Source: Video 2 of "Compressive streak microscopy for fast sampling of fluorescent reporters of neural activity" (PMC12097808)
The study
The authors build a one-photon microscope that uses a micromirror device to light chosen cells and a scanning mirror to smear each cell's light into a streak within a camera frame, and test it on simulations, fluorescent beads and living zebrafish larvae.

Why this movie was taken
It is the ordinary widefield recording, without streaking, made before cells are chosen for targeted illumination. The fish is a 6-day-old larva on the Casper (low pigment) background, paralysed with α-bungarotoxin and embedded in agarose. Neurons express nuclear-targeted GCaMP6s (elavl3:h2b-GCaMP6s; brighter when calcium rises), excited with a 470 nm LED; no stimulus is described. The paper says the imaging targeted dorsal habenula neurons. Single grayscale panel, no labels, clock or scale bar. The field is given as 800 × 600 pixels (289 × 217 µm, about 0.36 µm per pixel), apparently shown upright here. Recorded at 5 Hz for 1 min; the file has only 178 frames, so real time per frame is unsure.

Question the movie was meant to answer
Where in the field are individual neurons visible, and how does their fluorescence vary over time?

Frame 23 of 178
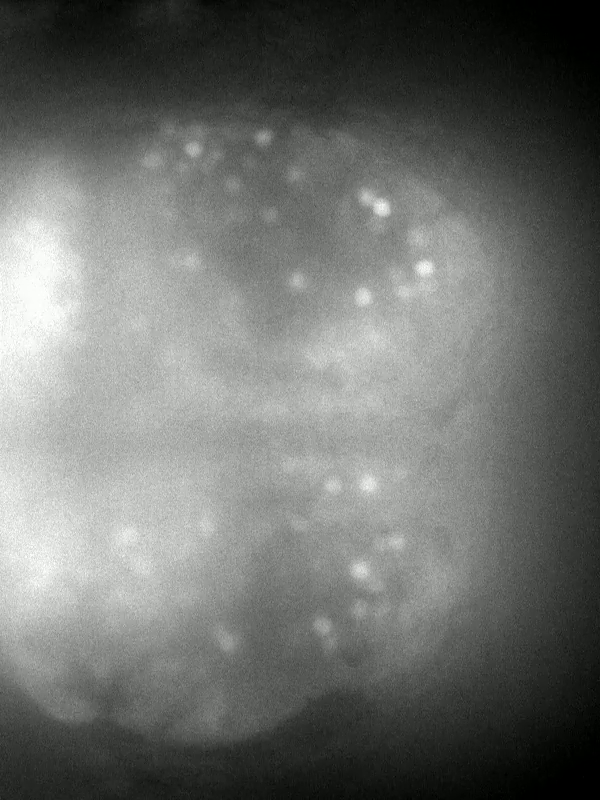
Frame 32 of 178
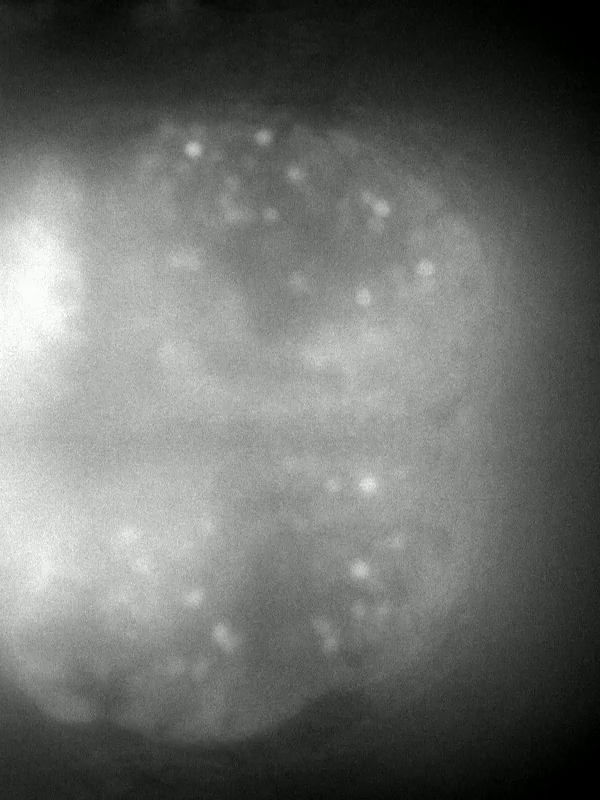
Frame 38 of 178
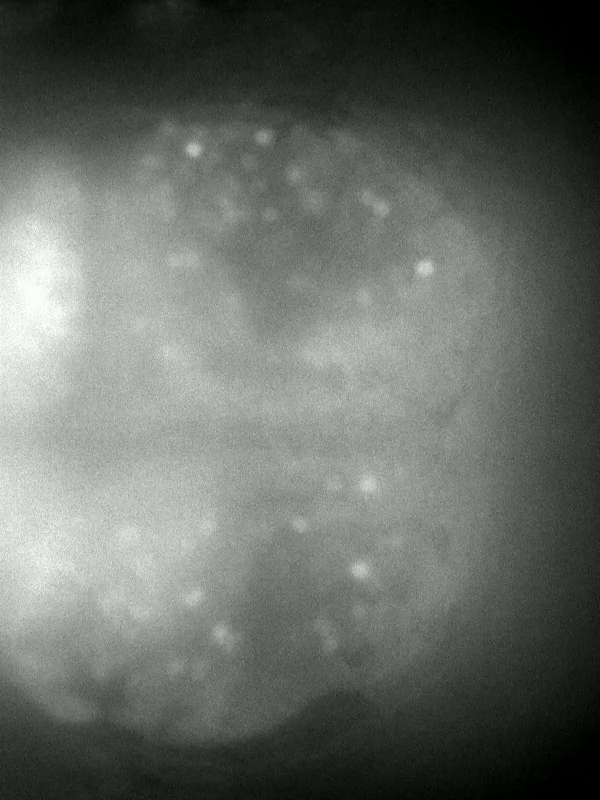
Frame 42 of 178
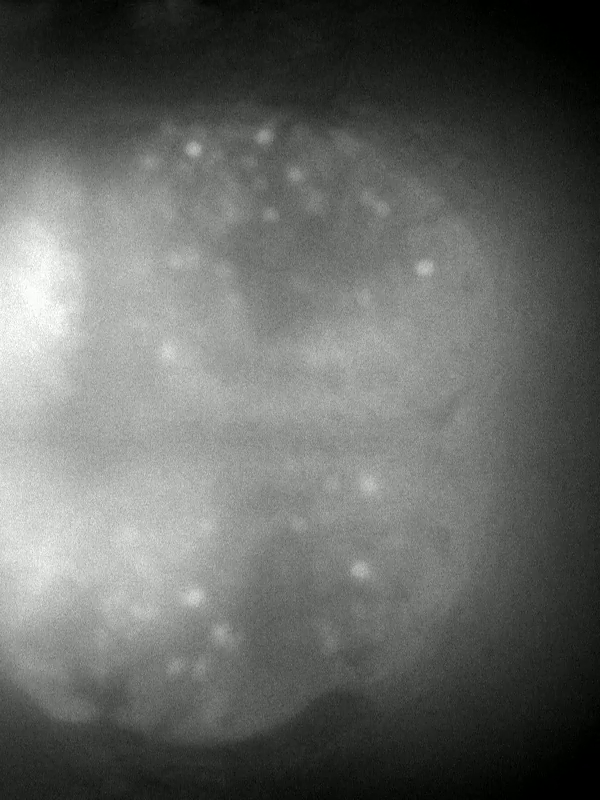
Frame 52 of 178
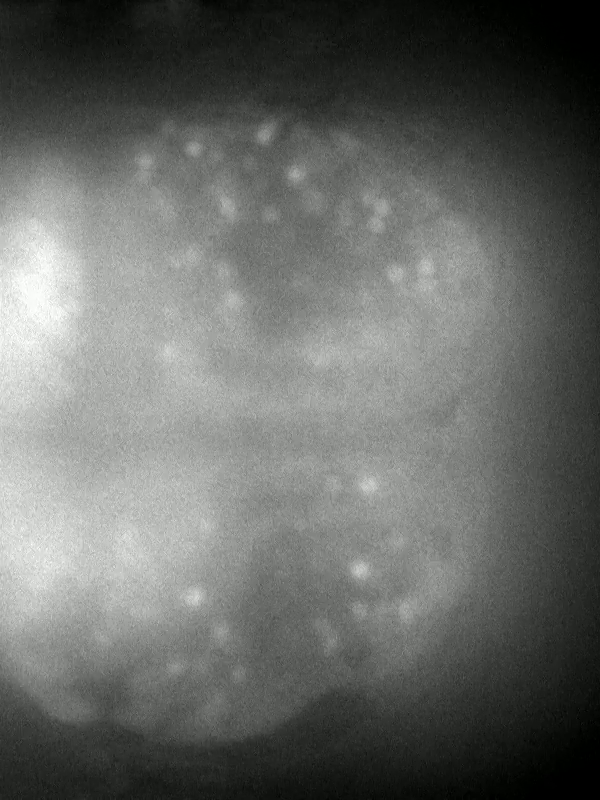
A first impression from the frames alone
Far-end bouts recur in the same place but recruit different combinations of neurons. Matching fixed positions across frames shows the membership changing. The far-end marginal nucleus that stays lit to about frame 46 (16-46) is the same position that lights again at 137-142 as part of the knot, but it does not stand out at 97-102. A nucleus about 11 µm away lights weakly in the second bout (52-61) and gives the strongest flare of the movie in the third (102-107), yet is inconspicuous in the first and fourth. The cell that leads the bright knot at 141 also lit at 97-100. The blurred glow behind them returns each time. Inference: a shared drive may reach the whole zone while local competition, recent firing history or threshold decides which cells respond, so different assemblies share one trigger. The notes describe each bout separately and do not track membership.

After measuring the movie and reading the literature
Brain flare-ups recur with different cells each time
In one resting zebrafish larva, a small patch of brain flared up four times in about a minute with a different mix of nerve cells each time, while the blurred glow of the matching patch on the other side rose in step; similar behaviour is already described in another part of the fish brain.

At the far end of one lobe of this resting larva's brain, neurons flared in four bouts, and 0 of 10 measured nuclei joined all four. The first reader's observation is correct. Drift and saturation are negligible, the nuclei are sharp, and fitting them over a smooth haze separates neighbours. The nucleus that dominates bout 1 and returns in bout 4 is flat at frames 97-102; its neighbour 10.6 µm away is weak in bout 2, has the strongest transient in the zone in bout 3 and does not rise in 1 or 4. One detail is wrong: the brightest cell of the last knot is preceded by two others. Bout boundaries are partly a choice, since haze is also raised at 66-81.

The explanation has two halves. First, is there a shared drive? Pooled rises cluster beyond shifted data (p=0.00025; p=0.00075 without the largest bout). Against this, the average pair correlation in the zone is zero and onset-count maxima are not significant. The blurred glow at the mirror tip of the other lobe rises in 4 of 4 bouts, and the two glows stay matched after removing midline and control brightness (r=0.84; 0.89 without bout 3). Scattered light is present, because empty background follows too (r=0.56), but midline and control areas follow less well (0.63, 0.35, 0.19). For sharp nuclei the left-right match is weaker: r=0.73, falling to 0.41 (p=0.09) without bout 3. The zone is also not fully separate from the rest of its lobe. So a shared drive is likely, not proved.

Second, what picks the cells? Overlap between bouts is 10, against 11.5 by chance and 19 if weak bouts were subsets of strong ones. A graded drive with fixed thresholds fails. Overlap is not reliably below chance (p 0.05-0.51), so chance, separate inputs and suppression by recent firing all remain. This cause is untested. The first reader's refutation criterion, overlap no different from random, is met for membership but not for timing.

The paper shows the cluster and both glowing tips in its standard-deviation image, without time, and does not discuss bouts. Its other fish movies light too few of these cells. In the tectum, recurring local bursts with reduced re-participation are published, incomplete recruitment is a modelling assumption, and bilateral assemblies are known. What is left is one fish's example at another site, named only by the authors.

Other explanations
1) Several sub-assemblies or separate inputs sharing the zone, about 20%. For: ordered onsets in bout 3; G, I and J rise together only there. Against: haze at both tips rises in 4 of 4 bouts. One-off bouts cannot separate this from variable recruitment.
2) Independent random firing, about 10%. For: onset maxima not significant (p 0.06-0.30), zone pair correlation -0.004, membership overlap at chance. Against: pooled rises cluster (p=0.00025; 0.00075 without bout 3).
3) Focus shift, drift or haze leakage, under 5%. For: one-photon widefield, scattered veil (background r=0.56). Against: drift at most 0.3 px; nuclei 10 µm apart go opposite ways; sharpness elsewhere creeps from 2.97 to 3.46 without steps at bouts. Axial position itself was not measured.
4) Graded drive with fixed thresholds, under 5%. Predicts overlap 19; observed 10.
5) Competition or recent-history suppression, 15-20%, as a part of the best explanation. For: overlap at or below chance (lowest p 0.05). Against: nuclei B, C and D join successive bouts; most choices give p above 0.05.

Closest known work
Nearest: PMC10030118 (opened). In larval zebrafish tectum, spontaneous bursts of compact groups recur; cells that took part are less likely to join another for tens of seconds, modelled as local excitation with slow suppression. Same: recurring local bursts with changing members, history proposed as cause. Left as new here: only another site, a far-end zone in a region the authors call habenula, and tip-to-tip matching of haze, in one fish.
PMC6850560 (opened): states that not all neurons in an assembly are recruited when it fires; tectum, same reporter.
PMC9940913 (opened): 100-200 overlapping, localised assemblies, some bilateral, one spanning pallium, habenula and interpeduncular nucleus. So bilateral co-activity is also a known kind.
PMC9450562 (opened): resting habenula, same reporter, low covariance around zero; agrees with our near-zero pair correlation. It cites Bartoszek 2021 for forebrain drive (not opened).
PMC6021757 and PMC8075578 (opened): compact tectal assemblies and high-coactivity frames.

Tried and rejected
Drift, saturation, duplicates. Haze leakage: local-background unmixing. Field-wide brightness as the cause of tip matching: regressed out instead of divided, because dividing forces negative values elsewhere; matching stays. One large event: left out; pooled timing and haze matching stay, left-right matching of sharp nuclei does not reach significance. My earlier statement that control clusters are wholly unrelated: withdrawn, as tip 1 nuclei follow the cluster on the same lobe. Competition as below-chance overlap: not established (p 0.05-0.51). Distance-dependent coactivity over 120 spots: no clear trend; -0.15 at 4-10 µm is expected from the ring subtraction, so not evidence. Repeating in Videos 3-5: too few cells lit.

